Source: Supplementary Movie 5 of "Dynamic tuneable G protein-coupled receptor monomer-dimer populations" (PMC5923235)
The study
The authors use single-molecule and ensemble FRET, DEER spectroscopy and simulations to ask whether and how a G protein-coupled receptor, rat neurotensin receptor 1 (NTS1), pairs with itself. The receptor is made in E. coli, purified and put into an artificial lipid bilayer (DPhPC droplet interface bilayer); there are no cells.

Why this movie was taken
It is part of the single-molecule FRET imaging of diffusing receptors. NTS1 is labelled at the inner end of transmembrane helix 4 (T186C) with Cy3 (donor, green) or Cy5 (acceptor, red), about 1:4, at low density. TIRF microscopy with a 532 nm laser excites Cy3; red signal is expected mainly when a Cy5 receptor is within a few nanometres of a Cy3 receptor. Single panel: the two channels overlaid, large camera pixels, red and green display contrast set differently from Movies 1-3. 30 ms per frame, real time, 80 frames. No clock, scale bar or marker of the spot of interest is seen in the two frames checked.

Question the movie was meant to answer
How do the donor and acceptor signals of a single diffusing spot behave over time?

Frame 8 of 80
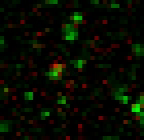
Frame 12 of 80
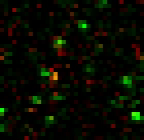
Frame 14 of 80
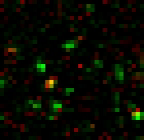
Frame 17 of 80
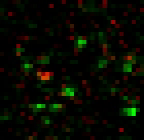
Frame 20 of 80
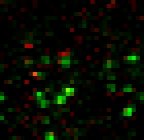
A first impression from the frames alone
The 'first' and 'central' pairs may be one NTS1 dimer lasting about 2 s, seen through dark gaps. The notes treat several pairs separately and take about 1 s as the longest stretch. Lined up on the contact sheets, all main acceptor-rich positions fall on one smooth path: it moves left from frame 3 to about 24, stays near the first site until the mid 40s, then drifts back right until about 70. After each dim or dark gap (near frames 7, 18-19, 21-23, 59-61, 71-74) signal returns within roughly 1-3 camera pixels of where it was lost. A faint mixed spot in frame 21 and a weak acceptor-leaning patch in frame 75 lie in or after gaps near the last position, so some gaps are dim rather than empty. Bright acceptor spots are rare elsewhere, so chance replacement by a new pair each time is unlikely (inference). If so, gap-based lifetimes report dye photophysics more than dissociation.

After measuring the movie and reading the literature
Probably one blinking receptor pair, not several
In this one movie, red spots that look like separate receptor pairs form a single wandering path of about two seconds with four short dark gaps; one pair whose dyes go dark is the likeliest reading, though only one of the four gaps clearly looks like a dye effect.

The test that would settle this, exciting Cy5 directly through the dark gaps, was not part of the experiment. What follows is therefore inference from one track in one movie.

A FRET signal from a diffusing receptor pair can vanish because the receptors part, a dye goes dark, or the pair changes shape. The first reader proposed that the 'first' and 'central' pairs are one pair seen through dark gaps.

The pixels mostly agree. One acceptor-bright spot can be followed from frame 2 to 71 and is bright in 62 of 70 frames. It drifts left, stays, then drifts right. After 4 of 4 gaps (7; 18-19; 22-23; 59-61) red returns within 3 pixels: 0.66, 2.67, 1.33 and 1.61. The second is long for its own diffusion (probability 0.046) and ends in a weak spot among green neighbours, so identity through frames 17-24 is likely but not shown. Bright acceptors are rare elsewhere, and the paper's formation rate predicts about 0.01 new dimers so close in that time. The claimed return at frame 75 is not clear of background.

The cause is readable in 1 of 4 gaps. In frames 59-61 both colours fade while a green neighbour stays lit. A parted Cy3 receptor should have turned green, so a dark donor or brief loss of both dyes fits better. In the other three, some green lies near the path but no more than random places can give.

Several results do not help. Movie 5's own return count equals its same-place control (2/4 against 1.95), though that control partly contains the same spot. Donor and acceptor rise together (r=+0.46). In Movie 1, returns after dark frames exceed chance at two thresholds (14/26 against 5.1-8.0; 12/21 against 2.7-5.0) but not the highest (3/11 against 0.75-2.2). Movies 2 and 3 were listed, not tested.

The paper holds much of this already. It calls Movie 5 one dimeric trajectory, plots trajectories of about 2.4 s, closes short gaps, and derives a 1.2 s half-life from k_on and equilibrium because bleaching prevented direct measurement. So the concern about gap-based lifetimes does not apply as stated. One remains: k_on counts new acceptor trajectories, so a long gap could count one dimer twice. Its size is unknown. The images of Figs 1-3 were not opened.

Verdict: the path is real up to frame 71; one pair is the best reading (about 0.70), and ordinary dye behaviour is the likeliest cause.

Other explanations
1. Handover to another pair in 17-24: about 0.2. For: 2.67 px jump (P 0.046), weak spot at 20-21, crowding. Against: off-track rate 0.013 per frame, low formation rate.
2. The same two receptors part and re-meet: about 0.1 in any one gap. For: some green in 18-19 and 22. Against: none clear in 59-61.
3. A real low-FRET dimer shape (the paper's rolling dimer): about 0.3 for 7, 18-19 or 22-23, since green may persist; poor for 59-61, where green is absent.
4. Focus or illumination dip: below 0.05. Frame-wide green for frames 58-62 is 9.0, 8.2, 8.7, 7.9, 8.5 and for 17-20 is 9.7, 11.2, 10.9, 11.6; the neighbour stays lit. A local dip in membrane height was not testable.
5. Noise or a tracker forced to make one chain: below 0.05 for the bright stretches (smoothed red mostly 80-169, 99th percentile 42). The tracker forces continuity in gaps, so distances were taken only between bright frames; the weak frames 20-21 are the exception most open to this.

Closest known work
Nearest: PMC5923235 (source, opened). Same: one dimeric trajectory, single trajectories over 2 s, gap closing, bleaching-limited lifetimes. Left as new: the position and distance of this spot's four gaps, and the loss of both colours in one of them.
PMC12824565 (opened, passages): smFRET tracking of MET receptors in living cells, about 1 s dimer lifetime, three-frame gap closing; persistent donor is read as dissociation, joint loss as leaving the TIRF window. Same logic; no return analysis in the passages read.
PMC5913388 (opened, passages): D2 receptor dimer lifetime by colocalisation, corrected for bleaching.
PMC10788918 (abstract only): Cy5 reversible dark states.

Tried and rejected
Fig. 4d matched to the track (best r=0.33, no match). Fig. 4a strip matched by eye (no match). Movie 5 sought inside Movie 1 (best correlation 0.52, no match). Return at frame 75 (90th percentile only). Movie 1 return test without a darkness requirement (54/79 against 7.7): inflated by threshold flicker, set aside; the same version in Movie 5 gave 1/3 to 3/5. Movie 5 return test with darkness: 2/4 against 1.95, no separation. Movie 1 at the highest threshold: 3/11 against 0.75-2.2, not claimed. Donor-acceptor anticorrelation: found positive, r=0.46. Formal tests in Movies 2 and 3 were not run.

